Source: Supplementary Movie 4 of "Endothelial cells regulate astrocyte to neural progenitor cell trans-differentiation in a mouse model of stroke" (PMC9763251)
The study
The authors use cultured brain cells and mouse stroke models to ask whether signals released by brain endothelial cells, including microvesicles, affect the identity of astrocytes. Calcium imaging is one of their tests of cell function.

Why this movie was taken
It is a control for the calcium imaging. It shows control astrocytes in culture (the methods describe primary astrocytes from newborn rat cortex) carrying the calcium sensor GCaMP6s, which gets brighter when calcium rises. The sensor was delivered by lentivirus under a ubiquitous promoter (pHAGE-RSV-GCaMP6s), about 5 days before imaging; other movies in the set use a neuronal promoter (hSyn). One greyscale widefield panel, no labels. The methods give 10 Hz imaging on an ImageXpress micro-confocal; the file has 601 frames. No clock or scale bar is seen in the frames supplied.

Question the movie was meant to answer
When the sensor is expressed from a promoter not restricted to neurons, does calcium signal in control astrocytes change over time, and if so, how fast and where?

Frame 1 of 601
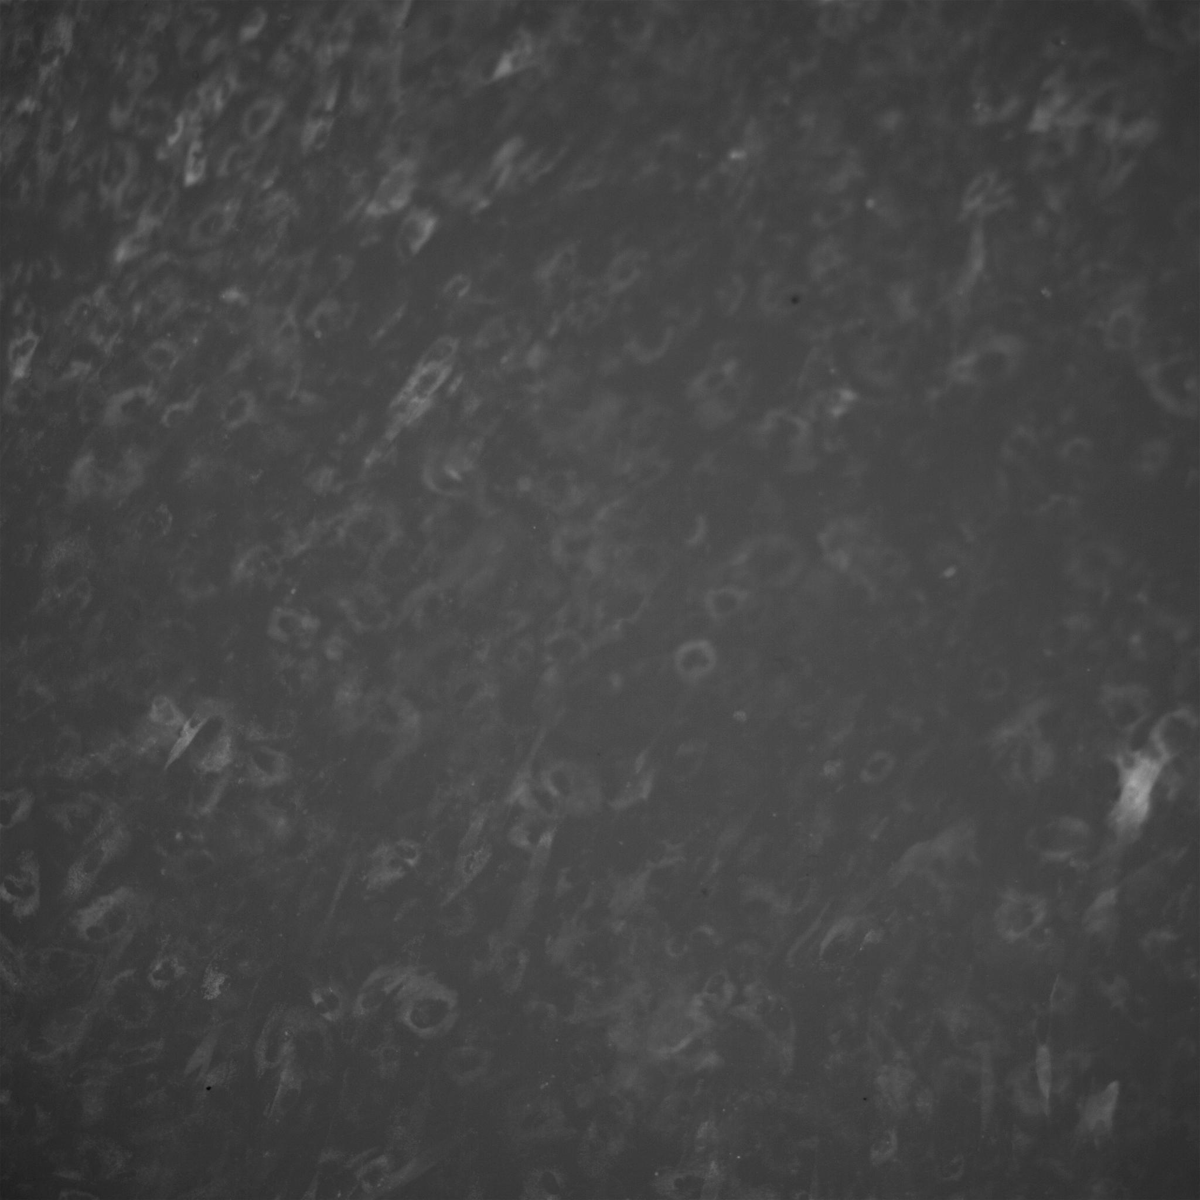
These cortical astrocytes form a crowded, flat layer, and most appear to be at low resting calcium, holding the ion in the endoplasmic reticulum and pumping it out of the cytosol. In astrocytes generally, transmitters such as ATP or glutamate act on G-protein-coupled receptors to make IP3, which opens store channels. Cytosolic calcium then rises over seconds, and the rise can spread to neighbours through gap junctions or released ATP. Astrocytes do not normally fire action potentials, so slow, local or cell-wide rises are expected here rather than the brief, repeated spikes of neurons. GCaMP6s reports them because calcium-bound calmodulin in the sensor makes its fluorescent protein brighter. The RSV promoter lets these non-neuronal cells make it, and the recording asks whether they signal spontaneously.

Many cells show a faint ring around a darker nucleus. This could be sensor in the cytoplasm, which is thickest around the nucleus. Control astrocytes given the sensor under a neuronal promoter show similar rings, however, so much of this glow may be the cells' own fluorescence rather than a report of calcium. A few cells are brighter, above all one broad, branched cell near the edge of the field. It may be caught in a calcium rise, or may simply carry more sensor after uneven lentiviral delivery; only change over time can separate these.

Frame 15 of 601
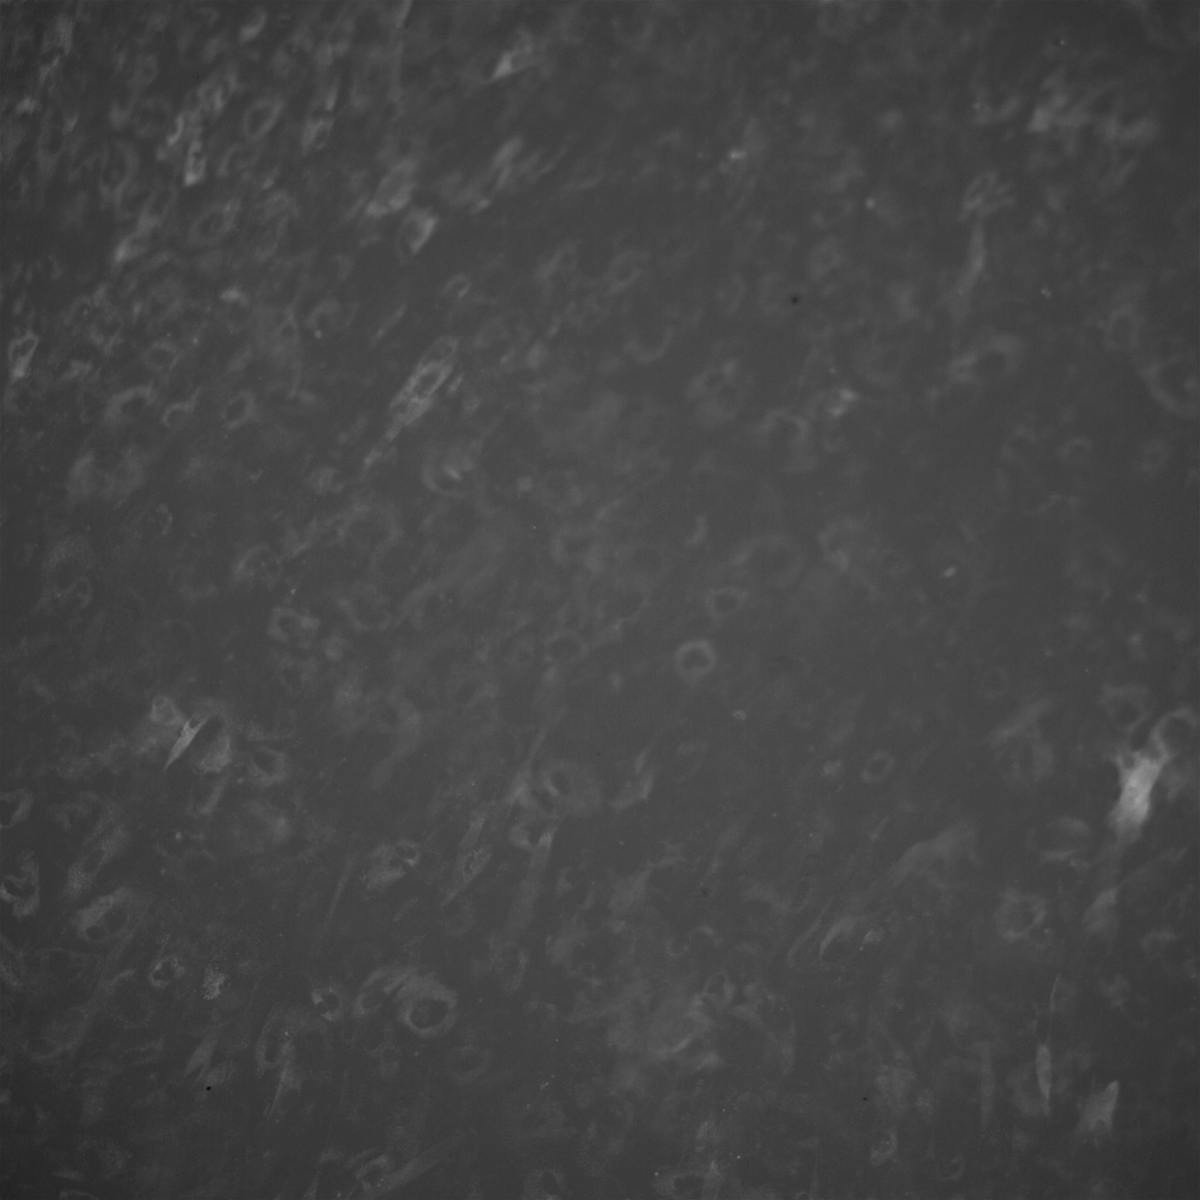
Most astrocytes show no calcium rise over this short stretch, probably about a second, but the layer is not quite still. The ring-like cells lose about a tenth of their contrast together and the branched cell about half that fraction. A fade shared by unconnected cells fits bleaching of sensor or of the cells' own fluorescence better than calcium clearance. Control astrocytes carrying the neuronal-promoter sensor fade in the same way.

Against that fade, a dim cell pressed between the branched cell and the edge of the field brightens, and one end of a broad, oval cell across the layer begins to glow slightly more. These are probably the first calcium rises, though uneven illumination near the field's edge shifts at the same time. A small start at one end of a cell is what local store release would look like before it spreads. No rise passes from one cell to the next. The branched cell's slight loss cannot yet separate high sensor load from a slow fall in calcium.

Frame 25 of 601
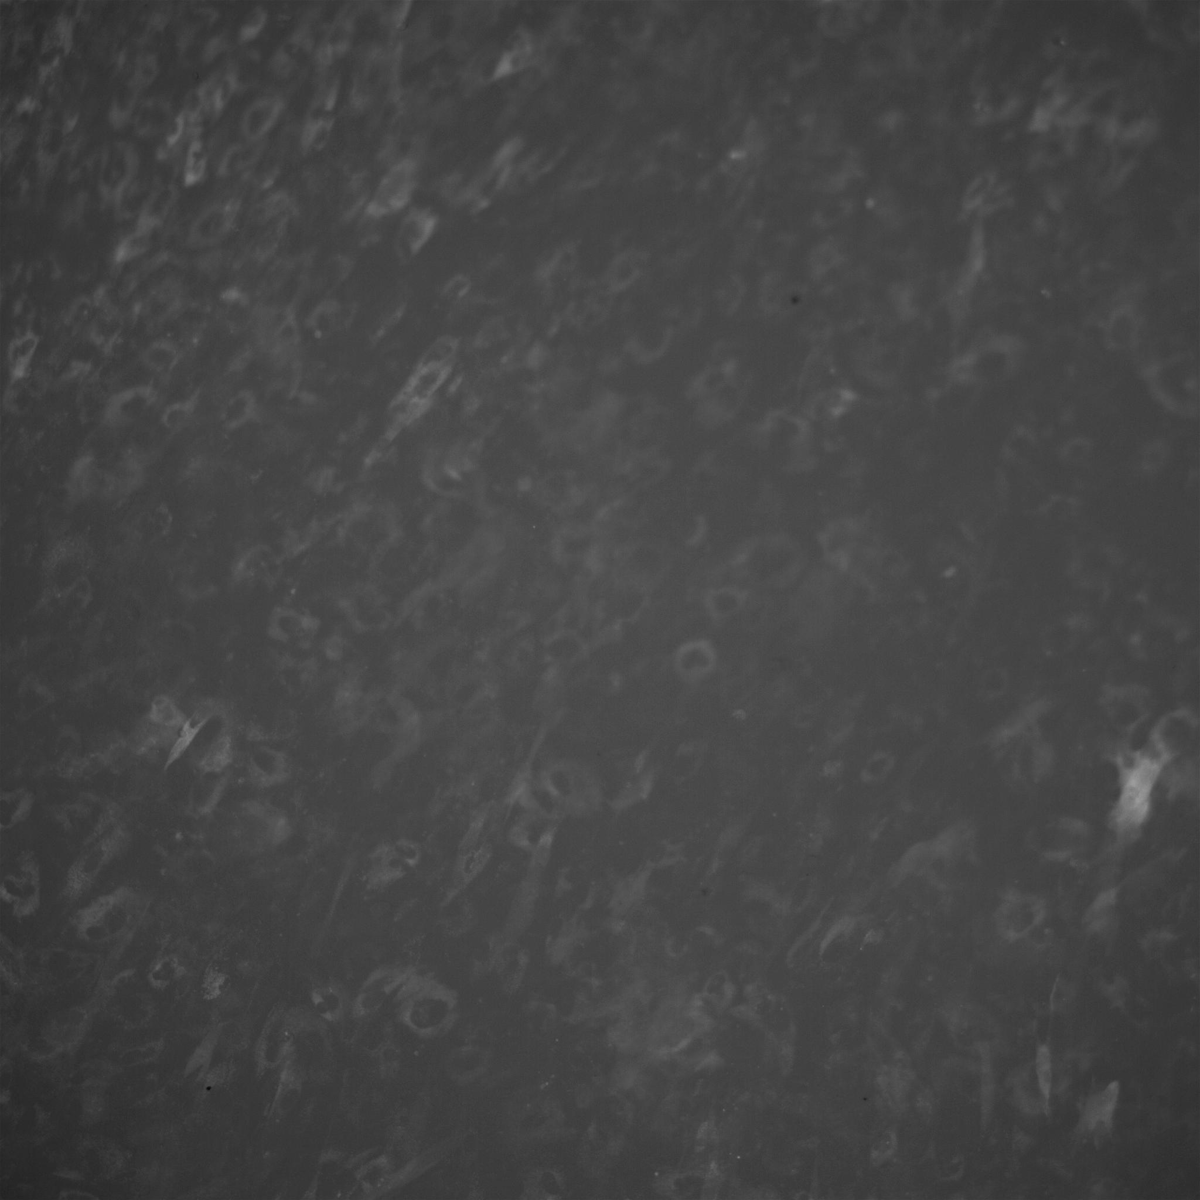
Calcium is probably beginning to climb at one end of the broad, oval cell across the layer from the branched cell, and along one side of a second broad, flat cell farther along that half of the layer. Both gains are faint and confined to part of the cell. In astrocytes generally, store release can start at one patch of IP3 receptors and recruit its neighbours, so local starts of this kind are expected if the rises are real. Calcium entry at one end of the cell could look the same.

The rest of the layer has no clear rise. The ring-like cells keep losing a little contrast together, and the branched cell's body loses a smaller fraction, which again looks more like bleaching than many cells clearing calcium at once. Nothing spreads between neighbours. The stretch is probably a second or less, so it shows only the first part of any slow astrocyte rise.

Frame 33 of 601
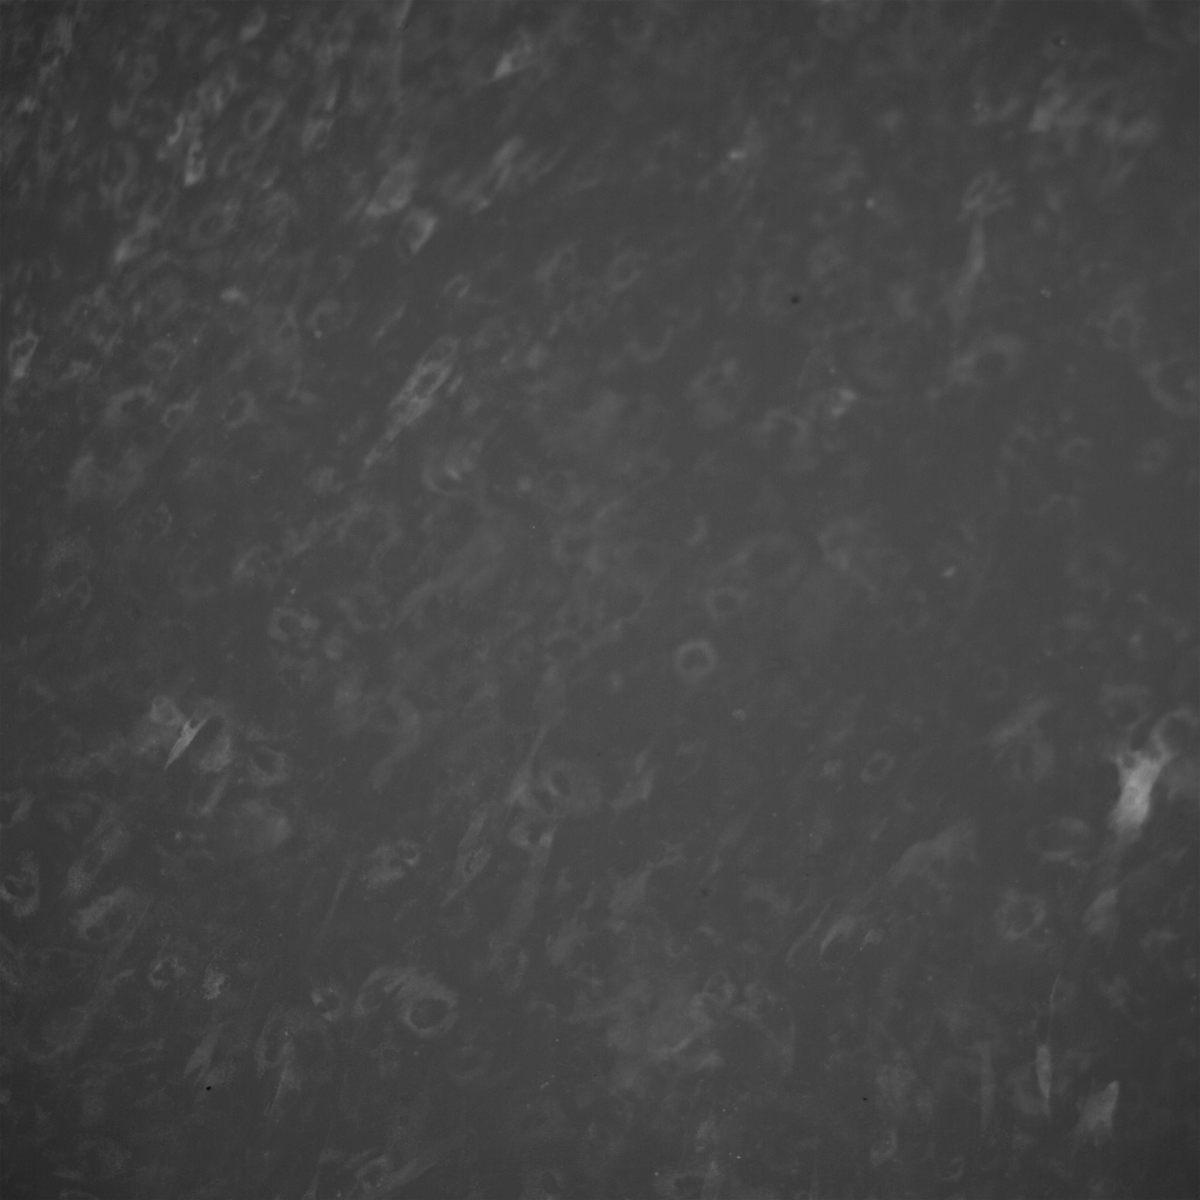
Calcium keeps climbing slowly in the same two broad cells: the oval cell gains signal from one end toward its middle, and the second flat cell along its starting side. Continued growth in the same place makes these real rises more likely than flicker. The slow build, over probably one to two seconds so far, suits gradual store release or entry rather than a neuronal spike.

The branched cell now changes unevenly. Its body dims slightly with the ring-like cells, while the end of its body away from the fork starts to brighten. Bleaching cannot brighten part of a cell, so calcium is probably rising at that end, unless a second cell overlaps it there. This is the first sign that the branched cell is responding and is not merely loaded with sensor. No signal passes between neighbours.

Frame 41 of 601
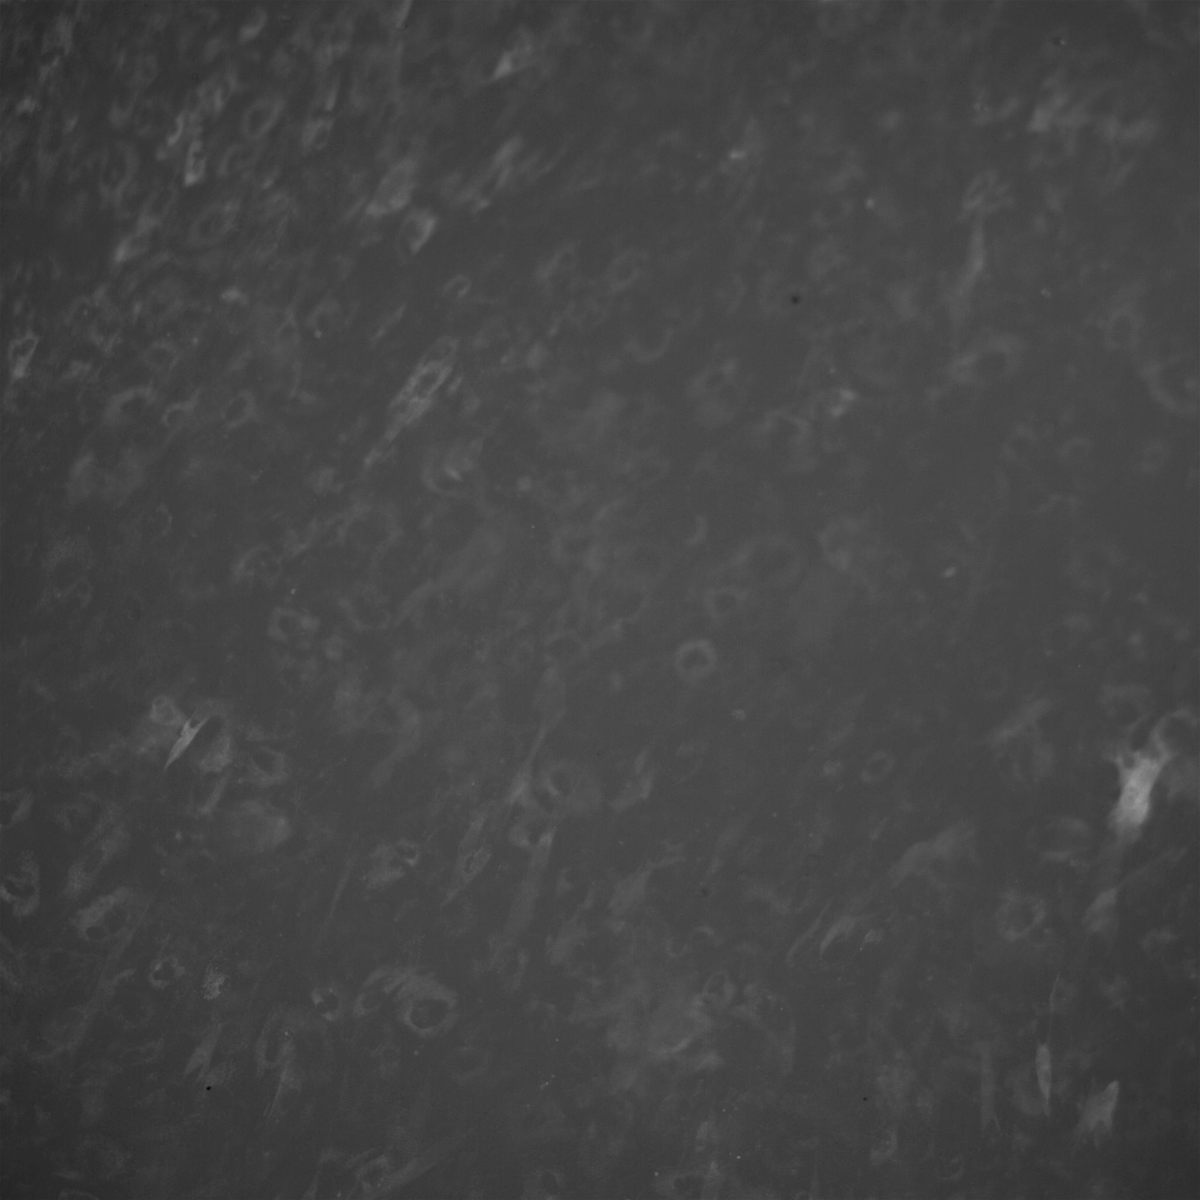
A third astrocyte joins the two already rising: a flat cell between the oval cell and the middle of the layer starts to glow at one small spot. The oval cell continues to fill toward its middle, and the second broad cell keeps brightening on its starting side. Three separate cells starting within probably one to three seconds of one another, with quiet cells between them, suggest independent local triggers. A shared cause, such as the light coming on or an earlier disturbance of the dish, could also stagger starts like this.

The branched cell's far end gains a little more signal while its body dims slightly, continuing the uneven change. The ring-like cells show no rise and only fade together, so they say little about calcium. The rises are too slow and too local for action potentials.

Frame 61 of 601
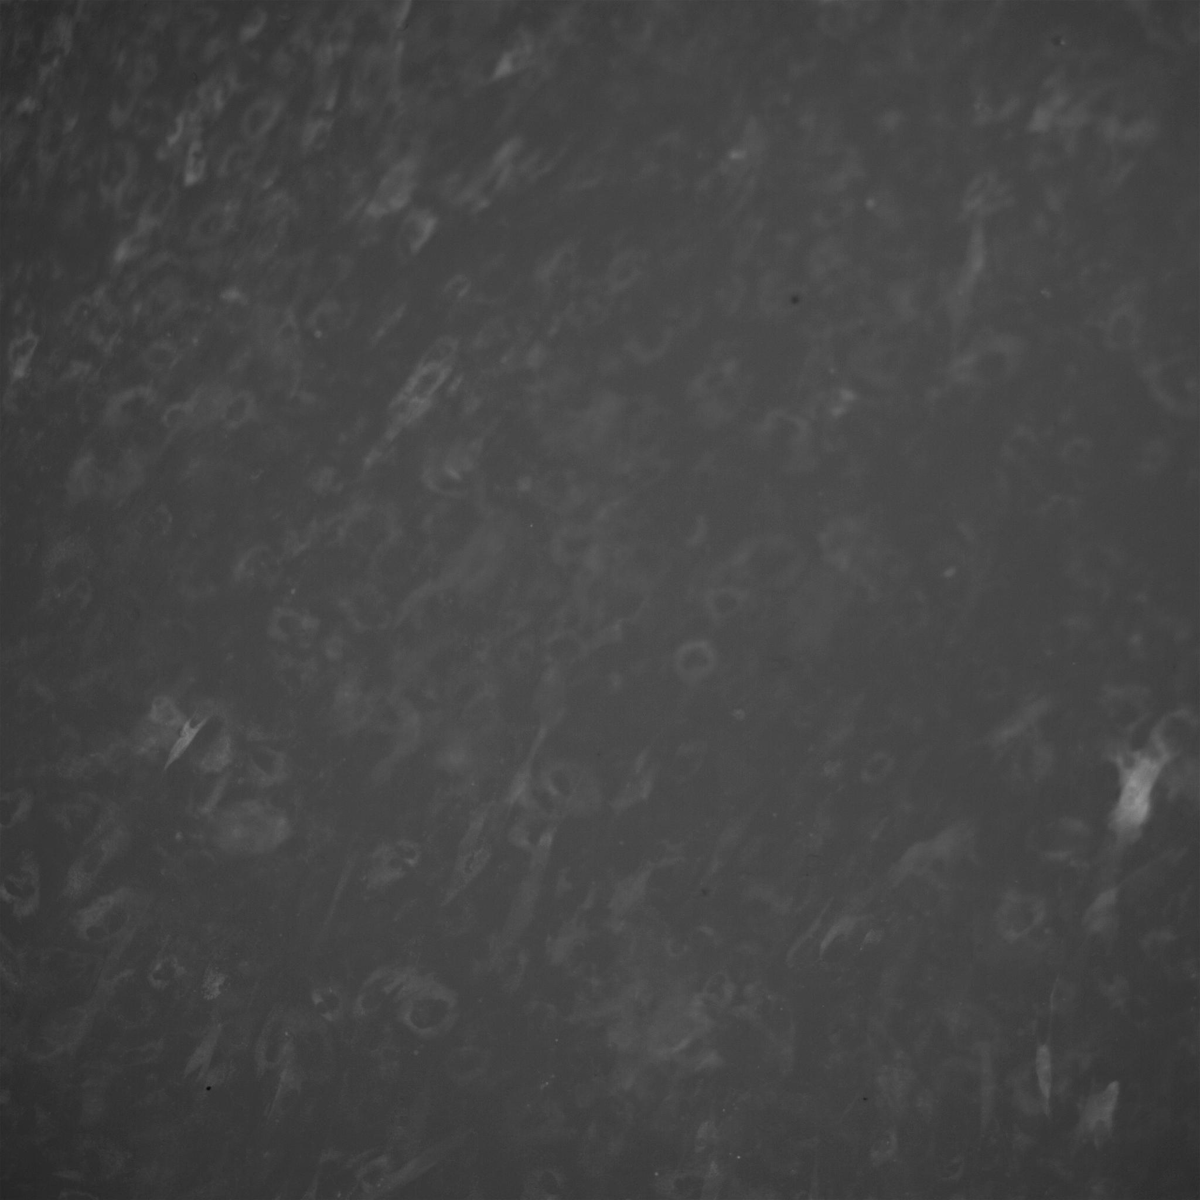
Calcium now rises clearly in three broad, flat astrocytes, so the layer is spontaneously active. In the oval cell the signal, which began at one end, sweeps across the body and lights the opposite end within probably about a second. The second broad cell starts to brighten on its other side as well, and the mid-layer flat cell grows from a spot into a bright patch. A rise that crosses a cell which does not move fits regenerative store release: calcium and IP3 open neighbouring receptors in turn. The movie does not identify the calcium source.

Quiet cells separate the three, and no front crosses them, so this is spread within cells rather than a wave through gap junctions or released ATP. The near-coincidence still leaves room for a common trigger. The branched cell's body dims by a small fraction, as the ring-like cells do, consistent with bleaching.

